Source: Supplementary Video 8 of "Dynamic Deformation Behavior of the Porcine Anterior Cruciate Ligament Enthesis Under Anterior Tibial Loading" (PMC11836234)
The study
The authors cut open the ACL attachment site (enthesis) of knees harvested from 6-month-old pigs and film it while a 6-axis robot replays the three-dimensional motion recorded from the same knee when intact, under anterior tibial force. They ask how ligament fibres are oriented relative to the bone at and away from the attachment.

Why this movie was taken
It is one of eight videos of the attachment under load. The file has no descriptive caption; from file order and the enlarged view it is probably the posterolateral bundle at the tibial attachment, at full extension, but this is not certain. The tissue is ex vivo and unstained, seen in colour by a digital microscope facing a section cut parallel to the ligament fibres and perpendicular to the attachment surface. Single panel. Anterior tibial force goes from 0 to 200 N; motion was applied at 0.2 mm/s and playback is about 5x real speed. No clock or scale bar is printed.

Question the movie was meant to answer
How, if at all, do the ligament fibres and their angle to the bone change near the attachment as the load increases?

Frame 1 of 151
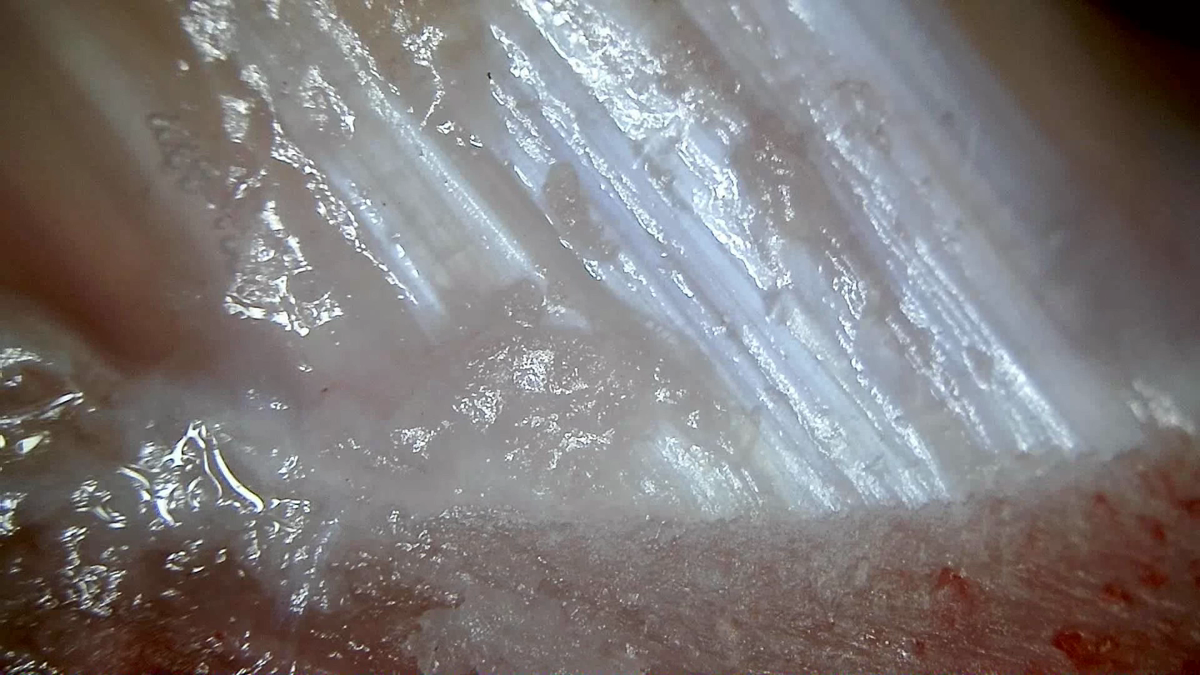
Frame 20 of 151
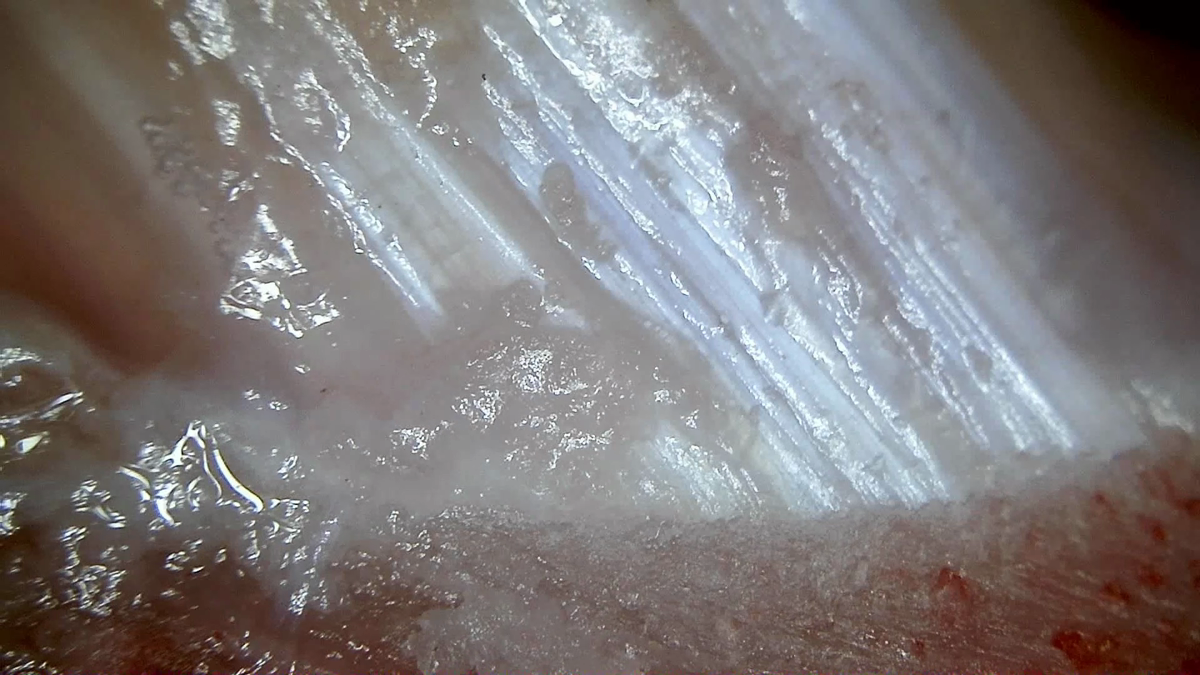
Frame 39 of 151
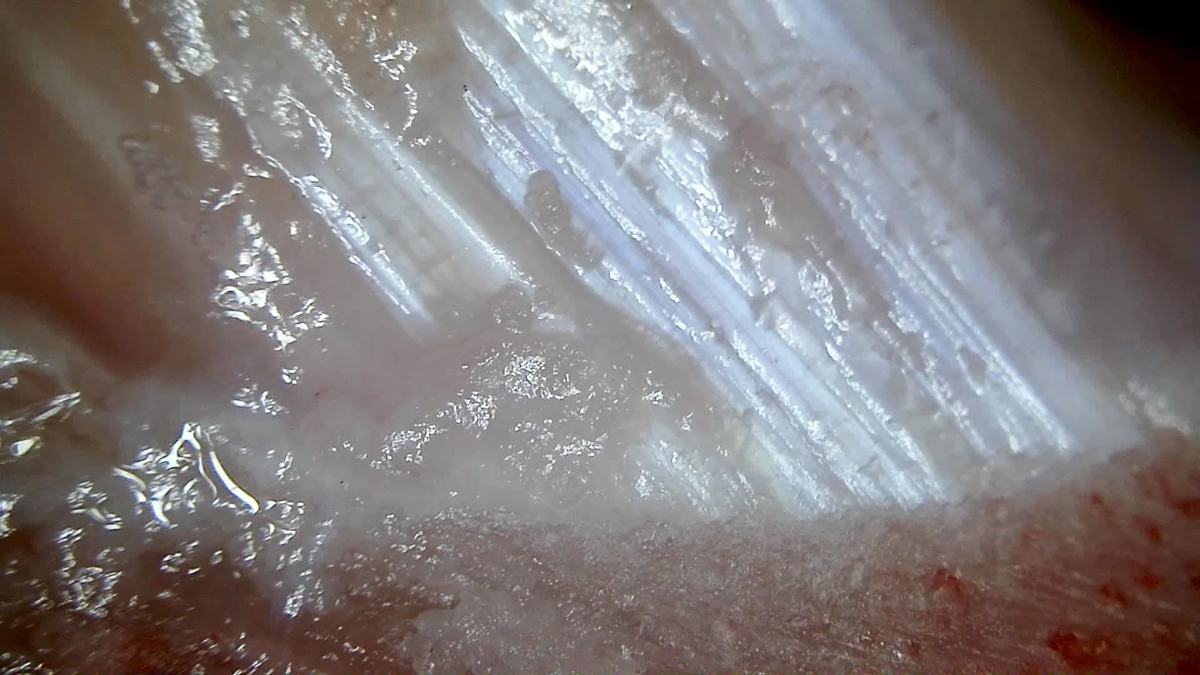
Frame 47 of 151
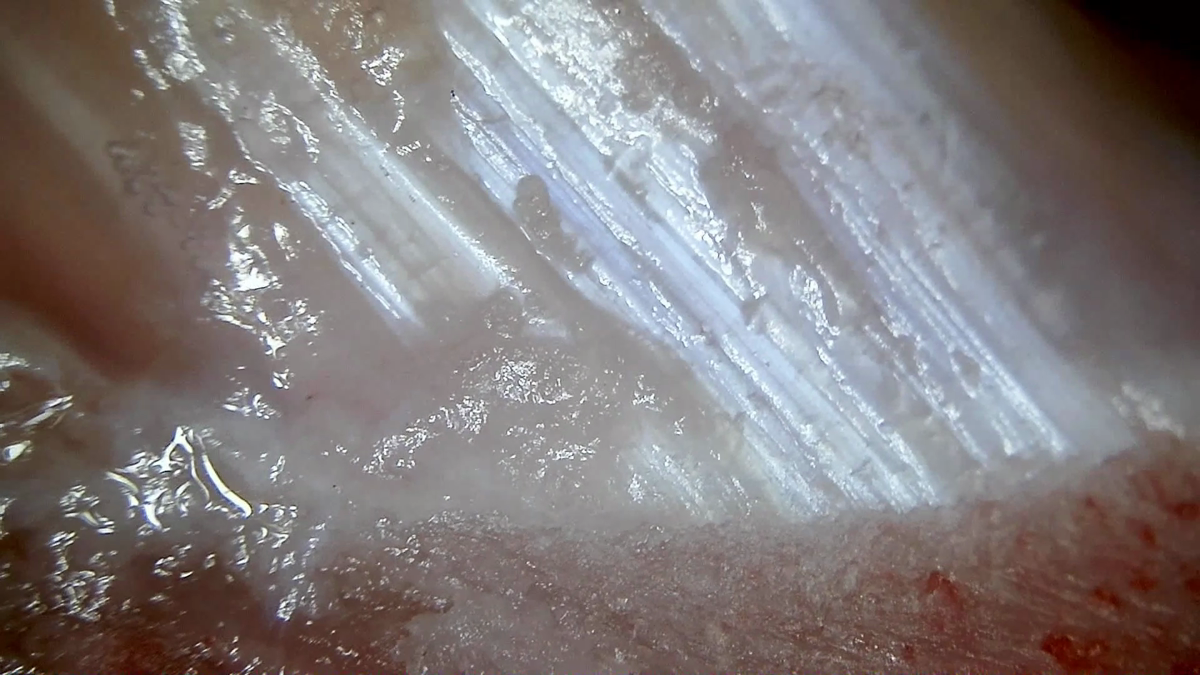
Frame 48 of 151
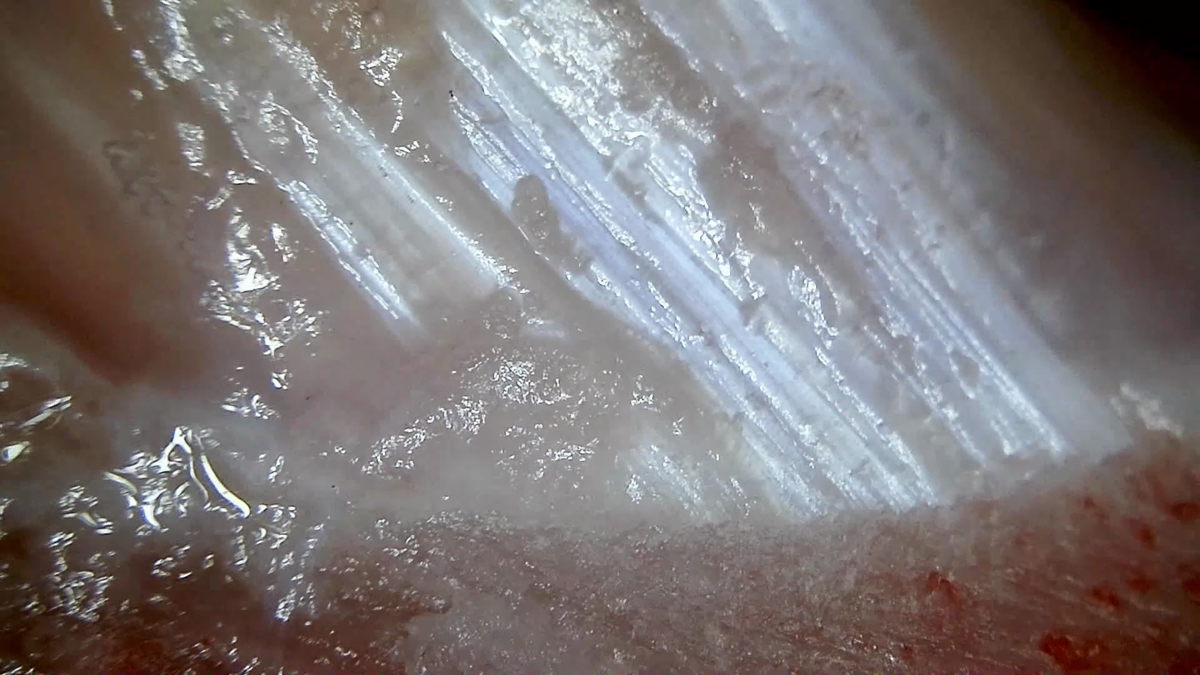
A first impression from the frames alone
Fibres lean as nearly straight units about the attachment, with no visible hinge band near bone. The frames show the central fascicles becoming more oblique to the bone by about five degrees (my notes). Fibres just above the interface turn about as much as those farther away, within one to two degrees. The slightly steeper last stretch is present at frame 1 and does not visibly sharpen. Stiff graded fibrocartilage is often expected to resist fibre turning and spread the bending above it. If that happens here, it must occur in a strip too thin to read, or the section moves in near-uniform shear parallel to bone. This bears directly on the movie's question.

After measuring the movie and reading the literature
Ligament fibres tilt alike near and far
In one loaded pig knee ligament, the fibres lean about five degrees closer to the bone, and averaged over the first 0.3 mm they turn about as much as those 0.5 to 1 mm away, although the first tenth of a millimetre is too noisy to settle.

Two things are unsettled. One camera cannot rule out motion out of the cut face, and the first tenth of a millimetre above bone is noisy.

Ligament usually meets bone through fibrocartilage, likened to the grommet on a plug because it should spread fibre bending. The first reader saw fibres leaning as straight units with no hinge band near bone.

Averaged over the scale the authors use, that is right for this specimen. I tracked surface texture and removed the bone's own motion. The central fascicles become 4.9 degrees more oblique within 300 micrometres of bone and 4.5 degrees at 500-1000 micrometres; the right fascicle gives 3.9 and 4.2. So near and far agree in two of two fascicle groups, in one knee. A second fit of the central group gives 5.2 and 4.6, and the match holds at three earlier frames.

Closer to bone, central displacement begins at the boundary with no dead zone, and a synthetic hinge spread over 160 micrometres would have been seen and does not fit. But there is a small step across the hand-drawn boundary, then weaker turning, about 3.8 degrees, up to 130 micrometres. Narrow bands there read as low as 0.6 degrees, and the right fascicle's first 80 micrometres is inconclusive. A thin zone of reduced turning is possible. Independent texture angles agree in only one sub-group. The claimed steeper last stretch at frame 1 was not clear.

The strain is mostly shear parallel to bone, with slight height loss and more stretch away from bone than near it, so shear describes it better than rigid pivoting. Why is untested: no histology of this section exists.

None of the three other enlarged movies shows the same match. They show other attachments and are partly defocused, so they show only that the method can report unequal turning.

The source paper already states the qualitative point. Fig. 5g,h is this specimen; the text says posterolateral fibres were always straight under load and suggests that their large insertion angle is why. Its angle measurements cover only the anteromedial bundle. What is added is numbers for one posterolateral section: a five-degree tilt, equal on average near and far, and exclusion of a broad graded hinge centrally. The finding is real but largely anticipated by the authors.

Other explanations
1. Out-of-plane tilt or emergence of the cut face contributes to the apparent turn (about 20%). For: magnification, focus and texture change; edge fibres come into view. Against: bone fits rigid motion plus scale. Untestable with one view.
2. A boundary step (local shear, or a misplaced hand-drawn line) followed by a mild graded zone over the first 130 um (about 15%). For: slope 3.8 deg at 8-48 px and low narrow-band values. Against: 0-80 um interval overlaps the far value centrally. Not excluded.
3. Highlights drag the tracker (about 5%). For: many highlights. Against: brightness clipped, low forward-backward error for 73-77% of points, similar averages with two window shapes. The synthetic control does not imitate moving highlights.
4. On cause: there may be little fibrocartilage at this spot. Rich fibrocartilage was reported in the tibial PLB, but in other knees. Not excluded.

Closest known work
PMC11836234 (opened): nearest; same specimen, says PLB fibres stay straight under load despite UF. Left as new: numbers for one PLB tibial section (about 5 deg tilt, near/far match) and exclusion of a 160 um graded hinge in its central fascicles. It cites Sevick and Sartori (insertion angle falls with load, rabbit and rat) and Thambyah (bovine MCL bending); these were not opened.
PMC13140517 (opened passages): review of the grommet idea; bending differs between and within attachments; no loaded profile in the passages read.
PMC4943914 (opened passages): human femoral ACL, regional fibrocartilage and attachment angle; static histology.
PMC12578471 (not opened; search opening only): porcine ACL insertion subregions, moduli and finite elements.

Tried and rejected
Structure-tensor angles as the main measure: contaminated near the boundary and by highlights, inconsistent between groups. First tracking run and first dense run on the other movies returned nothing, probably timed out; coarser versions ran. Claims that movie 5's bend straightens or movie 7's fibres steepen near bone: dropped, since frames are partly defocused, fibre angles were set by hand, and movie 5 values change with the angle chosen. Claiming that the whole turn lies within 100 um: narrowed, because the step and slower slope in a check allow a mild graded zone. Searches gave no loaded near-bone profile other than the source paper.

